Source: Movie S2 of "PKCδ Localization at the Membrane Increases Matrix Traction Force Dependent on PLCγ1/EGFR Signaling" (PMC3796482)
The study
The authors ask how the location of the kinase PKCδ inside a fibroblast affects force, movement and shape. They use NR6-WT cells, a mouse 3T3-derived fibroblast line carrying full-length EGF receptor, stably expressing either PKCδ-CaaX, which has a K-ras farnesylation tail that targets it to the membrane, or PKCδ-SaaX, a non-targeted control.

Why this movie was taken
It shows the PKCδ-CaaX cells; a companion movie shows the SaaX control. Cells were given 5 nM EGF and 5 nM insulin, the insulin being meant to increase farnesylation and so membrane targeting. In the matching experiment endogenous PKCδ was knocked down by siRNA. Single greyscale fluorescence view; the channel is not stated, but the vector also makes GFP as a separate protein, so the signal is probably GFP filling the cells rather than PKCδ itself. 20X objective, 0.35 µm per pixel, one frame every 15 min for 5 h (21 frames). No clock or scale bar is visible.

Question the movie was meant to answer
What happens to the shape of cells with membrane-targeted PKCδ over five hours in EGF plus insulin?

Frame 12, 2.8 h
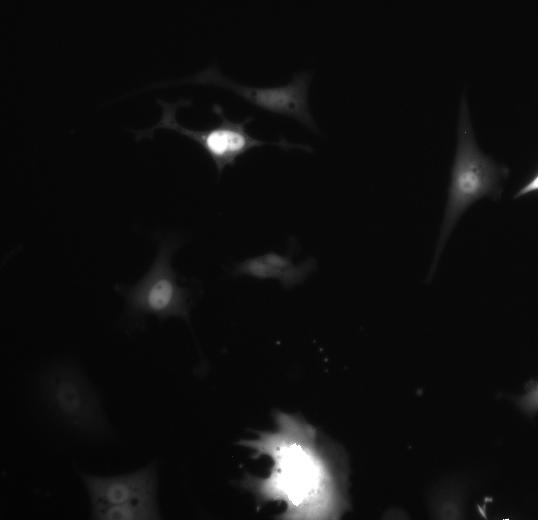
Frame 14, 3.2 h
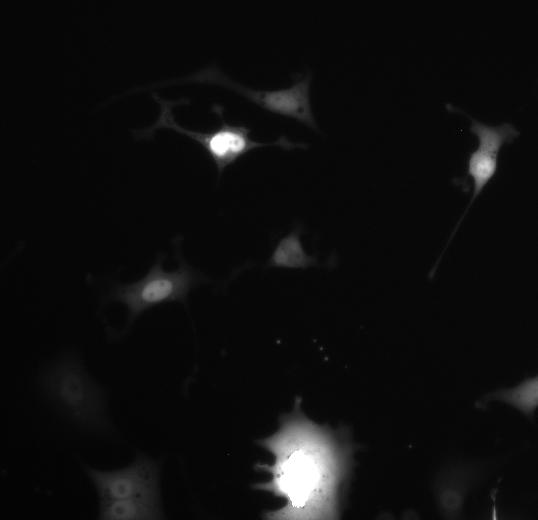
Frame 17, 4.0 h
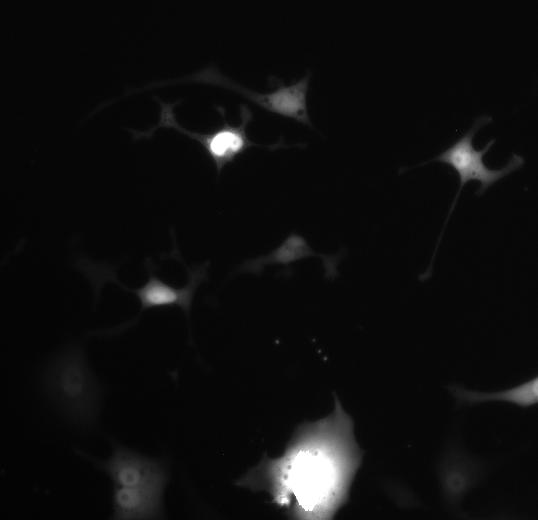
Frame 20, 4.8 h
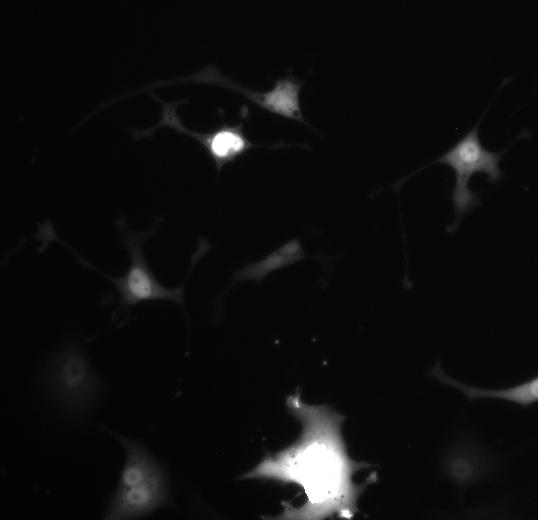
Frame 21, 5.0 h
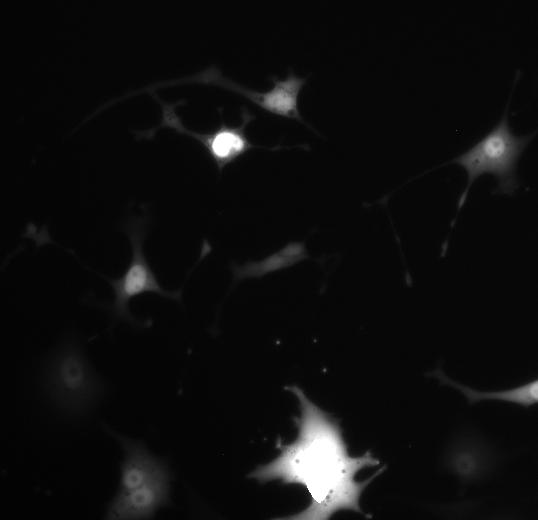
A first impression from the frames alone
The root of the anchored tail slides from the cell body out along another arm, making a moving Y-junction. At 4.2 h the tail leaves the body separately from the side arm. By 4.8 h the two meet at a Y well away from the body, and by 5.0 h the junction lies near the outer end of the arm while the tail tip still holds. In fluid membrane tethers, a Y-junction is known to slide so as to shorten total length. Here it may be a way for a cell to move off a tail without rupture or de-adhesion, a third option beside release and breaking. Zippering of two separate processes is an alternative.

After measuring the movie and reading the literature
A cell's tail shifts onto a neighbouring arm
In one fibroblast, a stuck tail first rooted on the cell body ends up hanging from the outer part of a neighbouring thin arm, because the point where the two threads join moves outward over about half an hour; why it moves was not tested.

What could not be tested comes first: nothing in this file can show why the junction moves, and the decisive tests (cutting a limb, membrane and actin markers, seconds-scale frames) are not available. Two checks that could be run came out against the reader's account. Measured total thread length rose, from 159 px in frame 19 to 176 and 181 px, and a second fork in the same movie moved inward with its body instead of sliding outward.

The geometry itself is real, as one event in one cell. In frame 18 (4.2 h) the tail and left arm leave the body at separate corners. By frame 19 their roots are 12-15 px apart. In frame 20 they meet at a Y about 50 px (18 um) out, found automatically at all four thresholds; in frame 21 the Y is about 77 px out and 19 px from the arm tip, found automatically at only one. Debris shifted no more than 2 px and the body moved the opposite way, so the junction truly went outward. The tail's bright tip persisted, creeping about 9 px, and its old path emptied. Breakage and regrowth to the same bulb cannot be excluded across 15-min gaps.

The mechanism is only partly supported. In frame 20 the tail leans towards the arm tip, so its pull could help drive the root outward, and the tail shortens from 108 to 85 px. But the angles, about 171/75/114 and 175/85/100 degrees, are not those of three equal fluid tethers, and the junction sits 16-19 px from that equilibrium. The Y is 14-18% shorter only than a hypothetical V between the same end points. The arm either carries much more tension or is stuck to the dish. A small web at the fork and an advancing arm tip make active outgrowth a serious rival. Zippering of two intact threads is disfavoured by a dim stem in frame 21, but hardly by frame 20.

In the SaaX control a thicker webbed fork advances about 40 px along one limb, after which the other limb fragments. So there is no reason to link this to membrane-targeted PKC delta, and it may precede ordinary tail loss. Escape without rupture was not shown, as the tail is still joined at the end.

The source paper counts protrusions and, in the text read and all five figures, does not describe this. The nearest paper opened is on axon zippering, with a similar vertex speed; merging vesicle tethers and branched retraction fibres are also known. What remains new is the setting: a single clear example of a known kind.

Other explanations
1. Active outgrowth of the arm or of a small web at the fork carries the root outward, about 22%. For: web at the junction, arm tip advances about 10 px per frame, thick web in the SaaX fork, rising total length. Against: the junction gains on the arm tip, 56 -> 27 -> 19 px. May act with tension.
2. Zippering of two intact threads, about 15%. For: V start, and about 1 um/min as in axon zippers. Against: stem/tip/tail signals 34/24/21 in frame 20 and 18/28/25 in frame 21; a two-thread stem should equal tip plus tail. Frame 20, at about three quarters of the sum, is only weak evidence; frame 21, about a third, is stronger. Stretching could thin either.
3. Old tail broke and a new thread grew to the same tip within 15 min, about 10%. For: unseen interval; faint tail. Against: tip bulb as bright throughout, no stump. Not excluded.
4. Overlap in projection, about 2%. Against: web, bend and automatic branch node; no crossing thread.
5. Drift or compression artefact, about 1%. Against: debris <=2 px.
Body retreat alone cannot move the junction outward, but explains much of the stem lengthening in frame 21.

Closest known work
NEAREST, PMC5478281 (opened, passages): axon shafts zipper, vertex moving about 1 um/min until tension and adhesion balance, reducing network length. Same: a moving Y vertex at similar speed. Differs: adhering axons, not one cell's tail and arm; here total length did not fall.
PMC8230032 (opened, passages): describes Cuvelier et al. 2005 (not opened): two vesicle tethers merge when close; unknown in rolling neutrophils.
PMC11900186 (opened, passages): retraction fibres are mostly branched, modelled as symmetric 120-deg junctions; about bulging, no junction travel in the passages read.
PMC8741771 (opened, passages): mobile three-way junctions in ER and soap froth.
PMC2910478 (opened, passages): filopodia move sideways and merge at a leading edge.
PMC9950420, PMC7666715 (opened): nothing matching in passages returned.
LEFT AS NEW: only the setting, one fibroblast's attached tail moving onto its own side arm.

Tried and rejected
Equal-tension 120-deg junction: not supported. Falling total thread length: came out against, it rose. Repeat in the mid-left cell: came out against, that node moved inward. Steady two-strand stem: disfavoured in frame 21, weak in frame 20. Drift: rejected. Passive stem from body retreat: rejected as sole cause. CaaX-specific effect: not supported. Automatic node in frame 21 found at 1 of 4 thresholds only.

